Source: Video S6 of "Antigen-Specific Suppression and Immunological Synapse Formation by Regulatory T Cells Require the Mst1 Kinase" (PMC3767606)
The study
The authors compare regulatory T (Treg) cells from normal and Mst1-knockout mice, and ask whether the kinase Mst1 matters for how Treg cells suppress other T cells and interact with antigen-presenting dendritic cells (DCs).

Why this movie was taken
It puts both Treg genotypes in the same tissue. LPS-stimulated bone marrow-derived DCs loaded with OVA 323-339 peptide were injected under the skin of the front paw of C57BL/6 mice; 24 h later the brachial lymph node was cut open and dye-labelled Treg cells were applied to the cut surface for 30 min before imaging. The Treg cells carry the OT-II receptor, which recognises this peptide. Blue: Mst1+/+ (normal) Treg cells. Red: Mst1-/- Treg cells. Green: DCs (CFSE; they look yellow-green here). Single panel, two-photon microscopy, 61 frames about 20 s apart, printed clock 0 to 19 min 50 s. Scale bar 25 µm.

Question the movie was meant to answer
How do Treg cells of each genotype move and interact with antigen-loaded DCs in lymph node tissue, and do the two differ?

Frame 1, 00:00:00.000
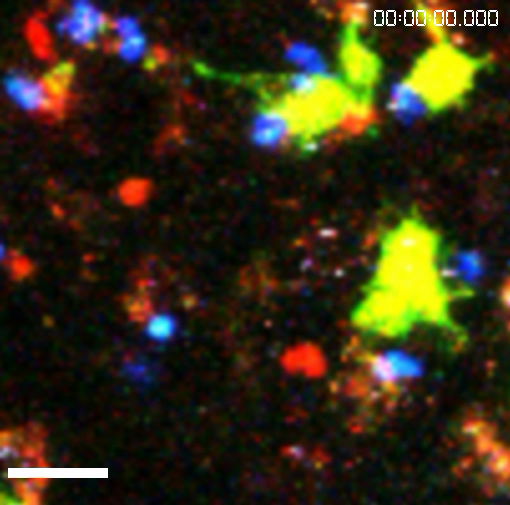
Dendritic cells in a lymph node display peptide on MHC class II, and T cells crawl over them to sample it. When the receptor recognises its peptide, calcium signalling and LFA-1 binding to ICAM-1 normally slow the T cell and hold it in contact. Treg cells use such contacts partly to restrain the DC, for example by CTLA-4 stripping its costimulatory ligands. In other lymphocyte work, Mst1 acts downstream of chemokine and antigen-receptor signals to support LFA-1 adhesion and polarity. Here, OT-II Treg cells with and without Mst1 meet the same OVA-loaded DCs, so a difference in attachment would point to the Treg cell itself.

At the start, the DCs are large, single bodies being roughly 15–20 µm across where they do not overlap, and extend processes, one of them long and thin, as expected of mature cells. Several Mst1+/+ Treg cells already lie against them: a small group around one DC, and another flush against its neighbour. The clearest Mst1-/- cells, rounded, elongated or two-lobed, stand free; a signal at one DC's edge could be a knockout cell or tissue autofluorescence, like the mottled patches, probably macrophages. The 30-minute loading allowed contacts to form before filming, but one frame cannot separate stable attachment from passing touch or overlap in depth.

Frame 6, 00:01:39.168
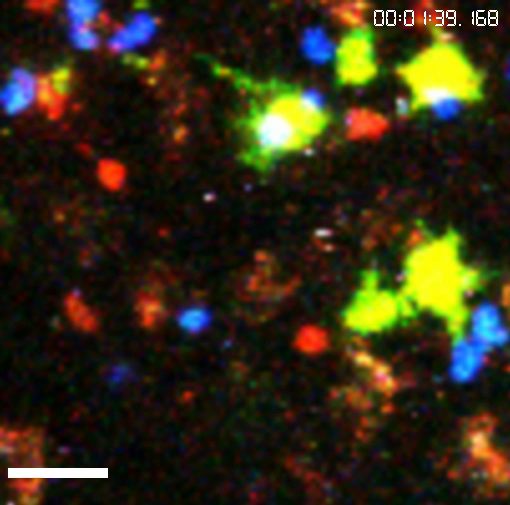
Mst1+/+ Treg cells are scanning DCs, mostly without letting go. One slides about 10 µm along the lower edge of its DC. In the neighbouring cluster one cell now overlaps the DC body, probably crawling over or under it, and a small one stays at the upper edge, while a third parts from that DC within about 40 seconds and crosses to the side of the small DC above. Two more converge at a process of the lower DC, one after dimming briefly, probably in depth. Moving while attached suggests dynamic adhesion rather than a fixed synapse, though touch cannot be proved in projection.

Mst1-/- Treg cells can crawl too: one free cell covers nearly 20 µm, so the motor machinery works. The uncertain signal at the upper DC's edge is now clearly a compact knockout cell; it stays almost in place as the DC body draws away, leaving a gap. Another sits near the lower DCs without evident attachment. Weak LFA-1 adhesion could explain this, but few cells and 100 seconds are thin evidence.

The large lower DC now looks like two cells separating, joined by thin processes.

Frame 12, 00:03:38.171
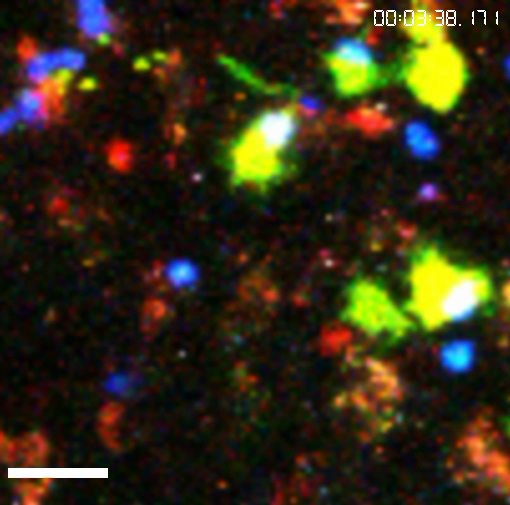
Mst1+/+ Treg cells are exchanging DC contacts rather than simply keeping them. The pair at the lower DC's process moves onto its base, and one continues over the body while the other ends just off the edge. The cell that had parted from the central DC comes to overlap the small upper DC. The cell that slid beneath the neighbouring DC crawls round its side and leaves, so a sliding contact can also end in departure. One normal cell still overlaps the central DC as that DC reshapes and shifts; adhesion could hold it there, though overlap in depth remains possible. A second is left near the DC's thin process as the body withdraws.

Mst1-/- Treg cells keep crawling: one travels nearly 30 µm through DC-free tissue, and another elongates then rounds up with little net movement. The compact cell between the upper DCs stays unattached. One now abuts the smaller lower DC, so knockout cells can reach DCs; whether they stay will test the weak-adhesion idea.

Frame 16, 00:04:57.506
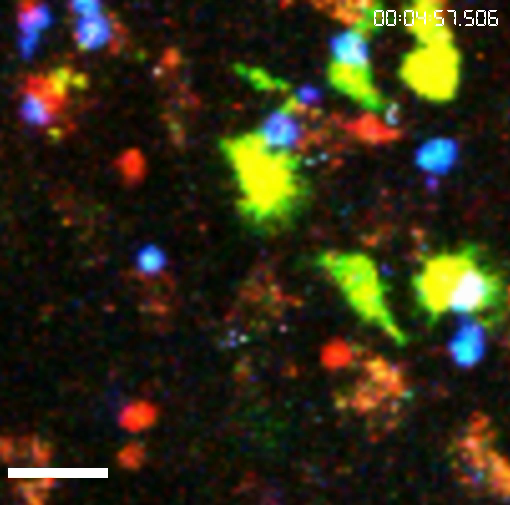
Mst1+/+ Treg cells keep renewing DC contacts, while an Mst1-/- cell loses its one clear encounter. On the larger lower DC, one normal cell stays over the body throughout; the other, just off the edge, stretches, forms a tapered front toward the DC and reaches its lower margin. This polarised return looks like active re-engagement, perhaps chemokine-guided, though neither cue nor adhesion is visible.

The knockout cell beside the smaller lower DC fails the test set earlier: within about 40 seconds the DC elongates and withdraws, and the cell is left rounded with a widening gap. Weak LFA-1 adhesion would fit, but the DC did most of the moving. The normal cell on the central DC is not carried along either: it ends at the edge as the body shifts roughly 7 µm away, weakening the idea that adhesion anchored it there.

The small upper DC keeps its normal partner while extending a process close to another knockout cell, offering a new chance for contact. Free cells of both genotypes crawl modestly.

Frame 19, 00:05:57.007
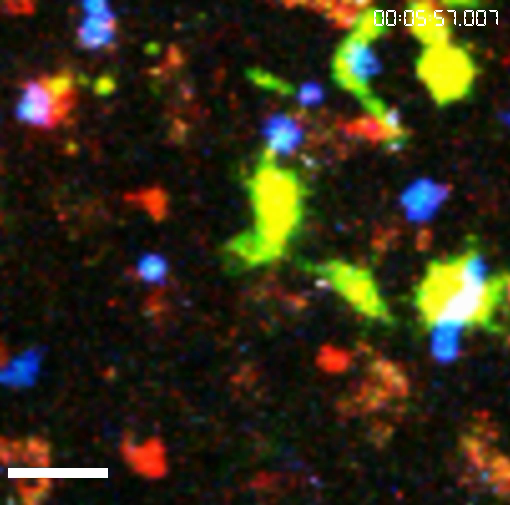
Mst1+/+ Treg cells keep their DC contacts while both partners change shape. On the larger lower DC, one normal cell stretches over the body and the other slides about 5 µm along the lower margin without leaving, so its return has lasted at least this minute. The small upper DC bends into a crescent around its normal partner, which suggests the DC is helping to shape the contact. The central DC draws further away and spreads a new foot on its far side, yet a thin process still reaches the normal cell. That qualifies the earlier view that adhesion did not hold them: the cell is not towed, but a tether may persist.

The upper DC's process now touches or overlaps the edge of an Mst1-/- cell, a contact apparently made by the DC. Another knockout cell, far from any DC, stretches toward a dimmer knockout cell and gathers again about 10 µm away, so its polarity and contractility work. A free normal cell crawls about 11 µm, a similar pace, so attachment separates the genotypes better than speed so far.

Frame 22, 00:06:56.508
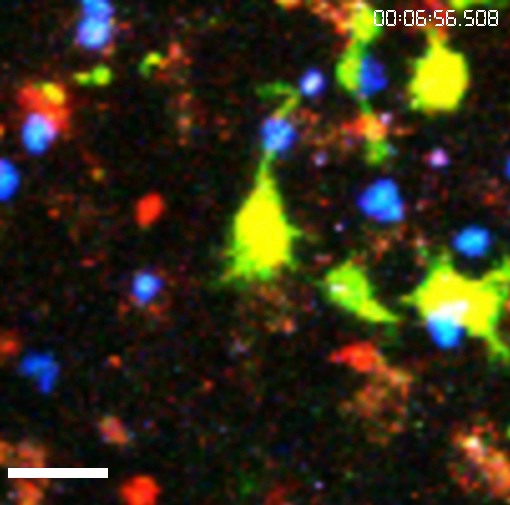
Mst1+/+ Treg cells are again turning over their DC contacts, now with a departure and a deeper engagement on the same cell. On the larger lower DC, the normal cell stretched over the body gathers at the upper edge within 20 seconds, then pulls free and rounds up. Its stretching therefore looks like migration across the DC rather than arrest. Its companion at the lower margin draws further onto or under the body and stays. The central DC moves about another 6 µm away while tapering into a process that still ends at its nearly stationary normal cell, strengthening the tether idea; the DC seems to deform more readily than the contact breaks.

The Mst1-/- cell at the small upper DC's process still overlaps it after a minute, so knockout cells may hold some contacts, though depth overlap remains possible. Another knockout cell rounds then elongates, moving about 6 µm without reaching a DC body, and a third crawls 8–9 µm. A free normal cell covers about 11 µm, so speed still hardly separates the genotypes.

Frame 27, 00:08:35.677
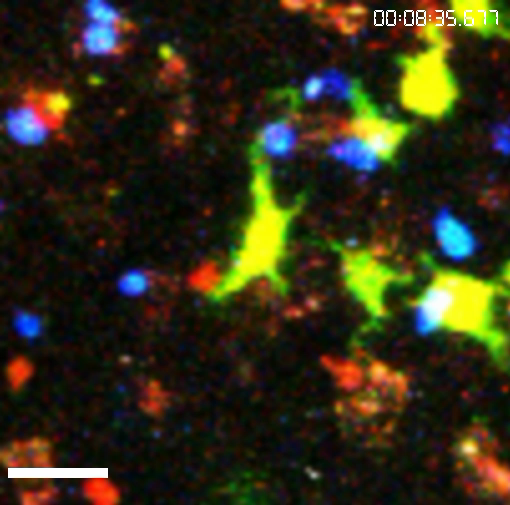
Mst1+/+ Treg cells are gaining and rearranging DC contacts on the small upper DC. A free normal cell stretches toward the tip of its process within 20 seconds, touches it about 40 seconds later, then flattens along the DC as the DC's body shifts down the process. The earlier partner crosses to the other side and stays near the thinning rear. This polarised approach then spreading fits LFA-1-supported engagement, though the adhesion itself is unseen. On the larger lower DC, the attached cell slides further across the body, while its former companion elongates nearby without returning.

An Mst1-/- cell also reaches a DC: it elongates, crawls about 20 µm, and meets a process the central DC has just extended. Loss of Mst1 therefore does not prevent approach; whether this touch lasts is the better test. The DC's tether to its normal cell persists. The knockout contact at the upper DC can no longer be judged, because its signal blends with the DC and tissue autofluorescence.

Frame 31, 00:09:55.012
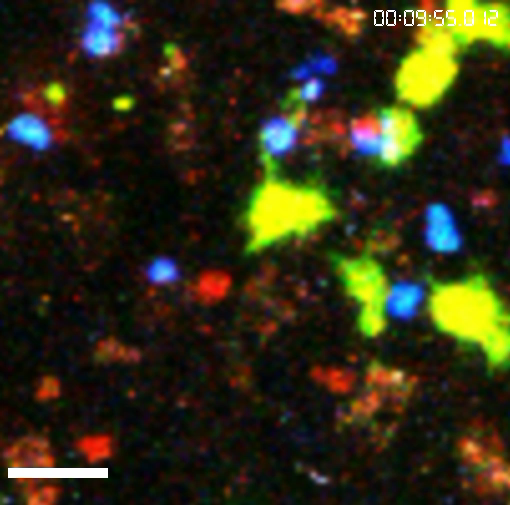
Mst1+/+ Treg cells and an Mst1-/- cell now fare differently on the same DC. The central DC retracts its lower process and bunches up about 9 µm nearer its tethered normal cell, which barely moves. The knockout cell touches that process for at least 40 seconds, then is left behind with a widening gap. Weak adhesion without Mst1 would fit, but the DC's retraction again ended the touch, and its tip may simply have been less securely anchored than the tethered end.

Normal cells still change partners: the one on the larger lower DC crawls off within about 20 seconds and settles against the smaller DC, so long contact here was not arrest.

As the small upper DC rounds up, a compact knockout signal reappears at its edge beside a normal cell. If it is the earlier cell, Mst1 loss does not rule out prolonged association, though depth overlap remains possible. Free cells of both genotypes crawl roughly 8–11 µm, so speed still does not separate them.

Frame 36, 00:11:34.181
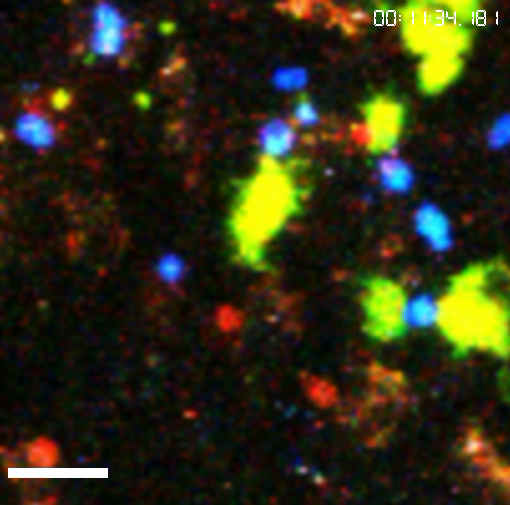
Mst1+/+ Treg cells combine a durable contact with fast turnover. The central DC pulls in its sideways process, lengthens along the axis of its tether and advances until its body abuts the almost stationary normal cell. The thin tether probably became a broader contact zone, consistent with a load-bearing adhesion, though the DC could also be crawling there for its own reasons. The normal cell beside the smaller lower DC now spans the gap to the larger one, touching both, so one Treg cell may sample two DCs at once.

On the small upper DC, the normal signal, possibly two overlapping cells, crosses the body in about 40 seconds and emerges below, now barely touching. The compact Mst1-/- cell stays at that DC's edge throughout. This is the strongest case so far against a simple inability to stay attached, although proximity does not prove adhesion.

Free knockout cells stretch, round up and crawl roughly 5–13 µm, while two free normal cells hardly move, so loss of Mst1 does not cripple motility.

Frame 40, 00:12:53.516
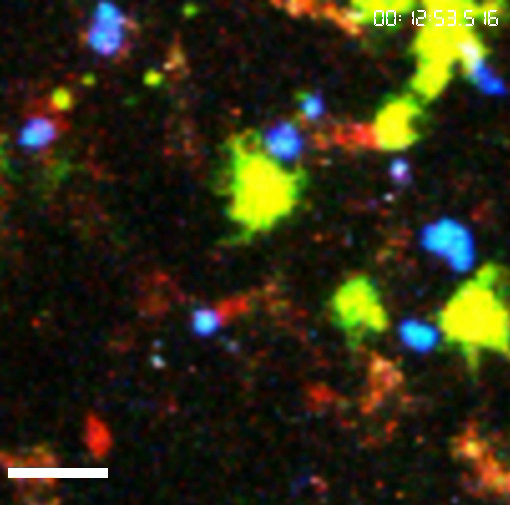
Mst1+/+ Treg cells keep trading DC contacts while one attachment holds. The central DC pulls in its trailing end and rounds up against the tethered normal cell, sending a ruffled extension along its side. The cell shifts only 2–3 µm, which fits firm adhesion. Another normal cell crawls in from the side and overlaps an arm the large upper DC extends within the last 20 seconds. Other contacts fail: one normal cell leaves the small upper DC, meets another Treg within 20 seconds, and the pair drifts toward the larger lower DC. It leaves behind only a 4–5 µm body of mixed signal, probably debris or a cell fragment. The two-DC bridge breaks as the smaller DC repolarises and backs away, and its normal cell then slips off the larger DC too. DC movement thus ends normal contacts as well; knockout losses after DC withdrawal are therefore weak evidence for an Mst1 adhesion defect.

The Mst1-/- cell at the small upper DC stays at its edge as the DC moves about 3 µm, although tissue autofluorescence blurs its outline. A free knockout cell crawls about 14 µm, a normal one about 16 µm, ending against another knockout cell: motility remains similar.

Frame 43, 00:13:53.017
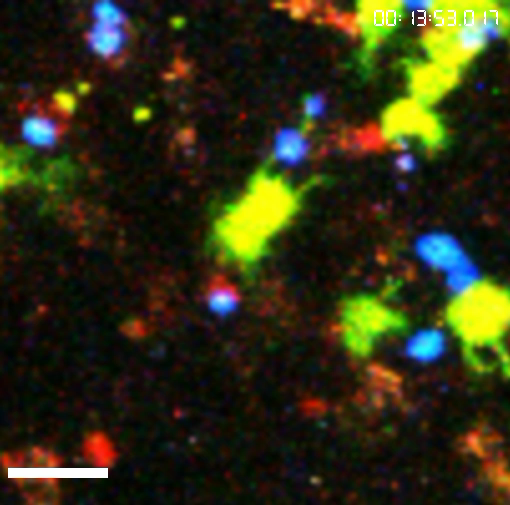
Mst1+/+ Treg cells hold, regain and slide along DC contacts while the DCs reshape around them. The central DC reverses: it elongates and retreats about 7 µm from its normal cell, which shifts only 2 µm, and the broad junction thins to a process still reaching the cell. This supports a lasting attachment but weakens the idea of a steadily maturing contact. Of the drifting normal pair, one cell reaches the larger lower DC's upper margin within 40 seconds and stays. The smaller lower DC pushes an arm back toward the normal cell it left, so DCs also remake contacts. On the large upper DC, a normal cell moves up to overlap the body. Another DC starts to spread faint processes into the field on the far side, away from the other DCs.

The Mst1-/- cell beside the small upper DC remains at its edge as that DC bends into a crescent, again arguing against complete loss of attachment, although autofluorescence still blurs it. Another knockout cell rounds up beside a normal cell, and the pair moves about 6 µm toward the central DC without clearly touching it: a new opportunity to compare both genotypes at one DC.

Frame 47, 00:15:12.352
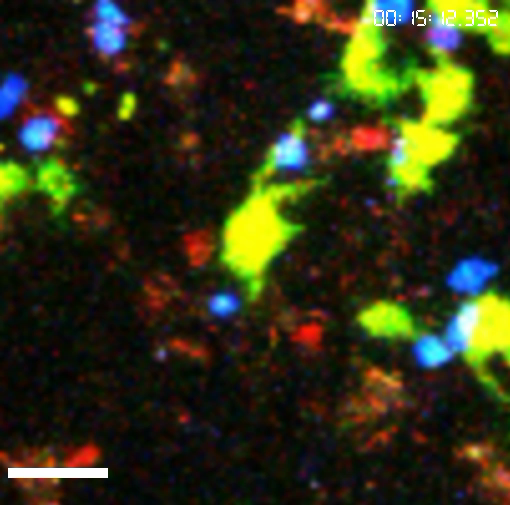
Mst1+/+ Treg cells are deepening their contacts, while an Mst1-/- cell leaves a DC by its own movement. On the larger lower DC, one normal cell slides about 11 µm along the margin and overlaps the body. The smaller DC tapers toward the normal cell it had lost and touches it, remaking the two-DC bridge through neighbouring Treg cells. The central DC shifts about 5 µm further away, but its process still runs alongside its normal cell toward a second, smaller normal-cell body, so one dendrite may hold both. A further DC pushes down from the upper edge beside the large upper DC.

A knockout cell appears against the smaller lower DC, touches it for about 20–40 seconds, then crawls off roughly 9 µm although the DC's near edge stays put. Unlike earlier losses, DC withdrawal cannot explain this, so weak LFA-1 adhesion gains some support. The knockout cell from the mixed pair brushes the central DC for about 40 seconds without settling, and its normal partner lingers nearby without clear contact.

The long knockout contact at the small upper DC now loosens after about eight minutes, part of it hidden behind the DC: the DC moves about 8 µm, the knockout cell stays put, a gap of 1–2 µm opens, and the mixed-signal fragment lies between them.

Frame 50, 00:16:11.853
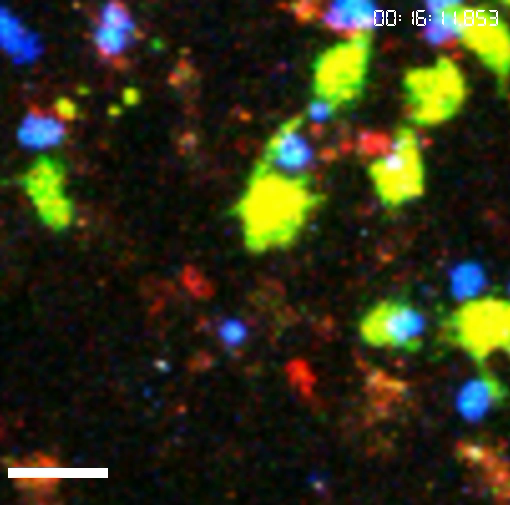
Mst1+/+ Treg cells shuttle between DC partners while DCs move back onto cells they had left. The central DC reverses again, coming about 7 µm back until its body abuts its almost stationary normal cell. Repeated stretching and return without losing this partner strengthens the case for a lasting attachment. The DC that pushed in from the upper edge separates from its neighbour and tapers down to the second normal-cell body, which may now touch two DCs, though at about 5 µm wide it could be only part of a cell. The lower two-DC bridge breaks as its cells part: one crawls about 9 µm onto the smaller DC, and the other slides roughly 18 µm along the larger one to its lower process. Crawling this fast argues against arrest.

The Mst1-/- cell by the small upper DC barely moves; the DC returns to its edge, with the mixed-signal fragment now overlapping that DC. Its renewed proximity is therefore the DC's doing. Both members of the mixed pair move 7–9 µm away from the central DC, so failure to engage is not unique to knockout cells. The knockout cell that left the smaller DC crawls another 11 µm away.

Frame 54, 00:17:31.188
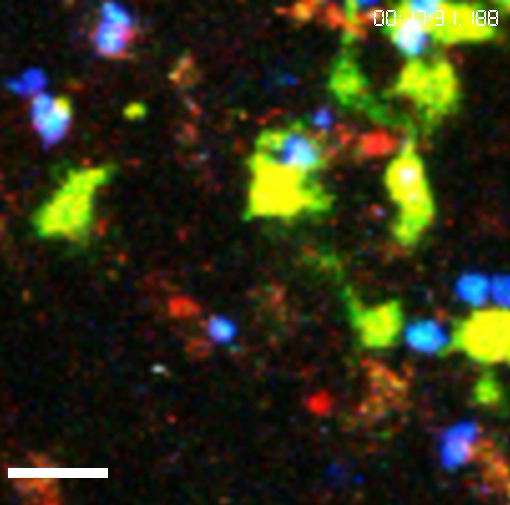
Mst1+/+ Treg cells again hold one contact and trade others. The central DC comes about another 6 µm closer and folds around its almost stationary normal cell, with DC signal now on several sides. This enlarges the apparent contact and supports lasting attachment, with the DC doing most of the moving. The small second normal-cell body loses its other DC, the one that came down from the upper edge: that DC dims, probably moving out of focus, and redirects a faint process toward the small upper DC.

Below, a normal cell slides off the smaller DC's body within about a minute to sit between both DCs, apparently remaking the bridge alone, while another leaves the larger DC's process and crawls about 12 µm.

The small upper DC touches the Mst1-/- cell again for about a minute, then lengthens and moves 5–6 µm while the knockout cell stays put and a narrow gap opens. The mixed-signal fragment travels with the DC, but it is too small to count as a normal cell, so this is not a comparison of genotypes. Free knockout cells still crawl 7–8 µm, so motility is preserved.

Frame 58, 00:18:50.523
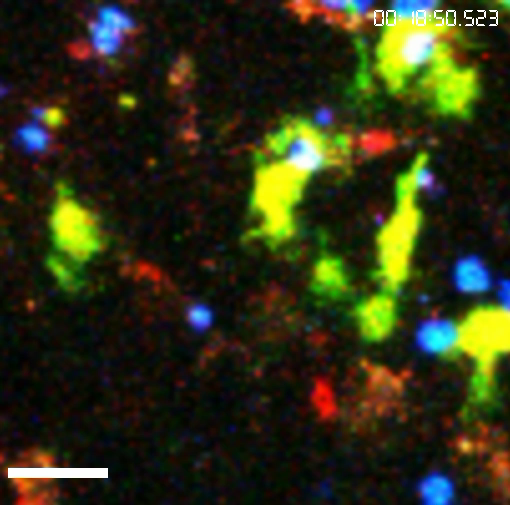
Mst1+/+ Treg cells keep their best contacts through DC remodelling. The central DC narrows and extends its rear, yet its upper lobe still surrounds the normal cell, which shifts less than 2 µm.

The small upper DC elongates and crawls, its body moving about 11 µm until its front meets the smaller lower DC, while its rear thins to a tail. A gap of roughly 5 µm separates the tail's tip from the nearly stationary Mst1-/- cell, so this knockout cell is not carried with the DC. The mixed-signal fragment slips back along the DC to the tail; it is not clearly a cell, so its staying says little about Mst1. The central DC extends faint signal toward the same knockout cell, perhaps a new contact.

The lower bridge breaks as its normal cell stays against the larger DC. A free knockout cell stretches and crawls about 12 µm toward another DC without reaching it, and a normal one covers about 13 µm: motility remains comparable.

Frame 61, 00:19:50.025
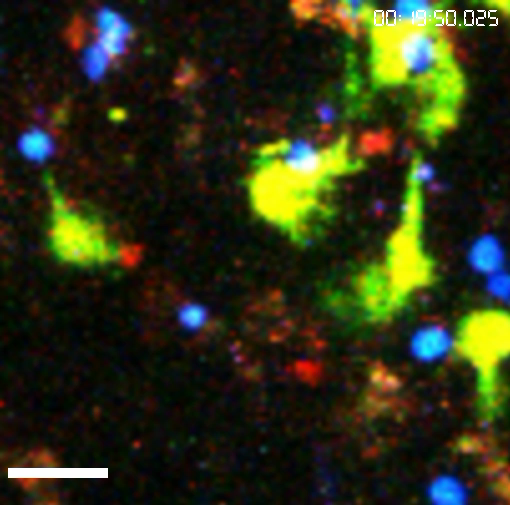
Mst1+/+ Treg cells keep their established DC contacts to the end, while Mst1-/- cells gain new ones. The central DC pulls in its rear and broadens around its almost stationary normal cell. It also pushes an arm up to the nearby knockout cell, touching it for about 20–40 seconds before the arm forks and a small gap opens. Another knockout cell crawls about 6 µm to meet an arm extending from the DC on the far side, and they still touch as filming ends, so DC encounter does not require Mst1.

The small upper DC runs into the smaller lower DC until their outlines merge, while its tail thins but still reaches the mixed-signal fragment. Touching DCs could offer a Treg cell one continuous surface to scan, though none is seen crossing here.

Overall, the longest attachment belongs to a normal cell, as an Mst1–LFA-1 adhesion role would predict, while crawling looks similar. One knockout cell nevertheless kept beside a DC for about eight minutes, and few cells, moving DCs and depth overlap keep the difference tentative.

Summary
Treg cells crawl over peptide-bearing DCs, probing MHC class II. Receptor signals and LFA-1 normally stabilise these contacts, through which Treg cells can restrain DCs. In this movie, contact was dynamic and depended on both partners' movements. Mst1+/+ Treg cells touched DCs from 0:00 and often slid along, left or exchanged them. One spanned two DCs at 11:34. The steadiest pairing involved the central DC and one almost stationary normal cell, in contact or close apposition for essentially all 20 minutes: the DC overlapped the cell early (1:39–3:38), withdrew but kept a thin process on it (5:57), returned (11:34), retreated again (13:53–15:12) and folded around it by 17:31–19:50.

Mst1-/- Treg cells crawled, stretched and reached DCs, but most clear contacts were brief. Two ended as the DC withdrew (about 4:20 and 9:35); one ended when the Treg cell left a DC that stayed put (about 14:50). The exception stayed against the small upper DC from about 5:57 to 14:00, partly hidden behind it, and touched it again near 17:00. Another knockout cell touched a DC at the end. Free cells of both genotypes crawled at a median of about 5.5 µm per minute.

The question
The movie answers partly. Both genotypes reach antigen-loaded DCs and crawl at a similar pace here, although Mst1-deficient T cells were slower in lymph nodes in earlier work (cited in PMC4136924); few cells in one field may hide such a difference. Normal cells were more often at a DC: about 47% of their detections lay within 1 µm of one, against 16% for knockout cells. The longest contact was also normal, about 20 minutes against about 8. This fits Mst1 helping Treg cells attach, probably through LFA-1; in other T cells, loss of Mst1 and Mst2 weakens high-affinity LFA-1 binding (PMC5376635). The movie itself does not report LFA-1.

The difference may be smaller than it looks. The DCs are also bright in the channel used for knockout cells, so a knockout cell lying over a DC disappears, whereas a normal cell there remains visible. Leaving out overlapping cells, the figures are 22% and 16%. DC movement ended contacts of both genotypes, some free normal cells also failed to engage, and projection can mimic touch. The eight-minute knockout contact and the final one argue against an absolute defect. Contact durations need counting across several lymph nodes, with a DC label that stays out of both Treg channels.

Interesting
1. The central DC repeatedly left and returned to a nearly stationary normal Treg cell (5:57–19:50). Adhesion may anchor the DC, or nearby tissue may hold the cell: the knockout cell about 20 µm away was almost as stationary throughout, even when no DC touched it. Immobility alone therefore does not show attachment or need Mst1. Blocking LFA-1 or ICAM-1 while imaging membrane and calcium in 3D would test this.

2. Normal Treg cells often kept crawling on DCs despite a receptor matching the loaded peptide, and one apparently bridged two DCs (11:34). In intact nodes, nearly all naïve OT-II contacts with peptide-loaded DCs lasted more than 5 minutes (PMC6682365), so these brief exchanges stand out. Serial moving contacts might let one Treg cell restrain several DCs, but weak peptide display or the cut tissue could also explain them. I am fairly confident of the crawling, not its function. Comparing peptide-loaded with unloaded DCs, using calcium and CTLA-4 reporters, would help.

3. Small, round, DC-labelled bodies of about 4–5 µm appear near Treg cells (5:57, 11:34, 15:12), and a mixed-signal body of similar size stays at the small upper DC after a normal cell leaves it (11:54 onward). They could be fragments of dying cells, or slices of deeper ones; I am unsure. Annexin V and caspase staining, with and without Treg cells, would tell whether cells are dying and whether Treg cells contribute.

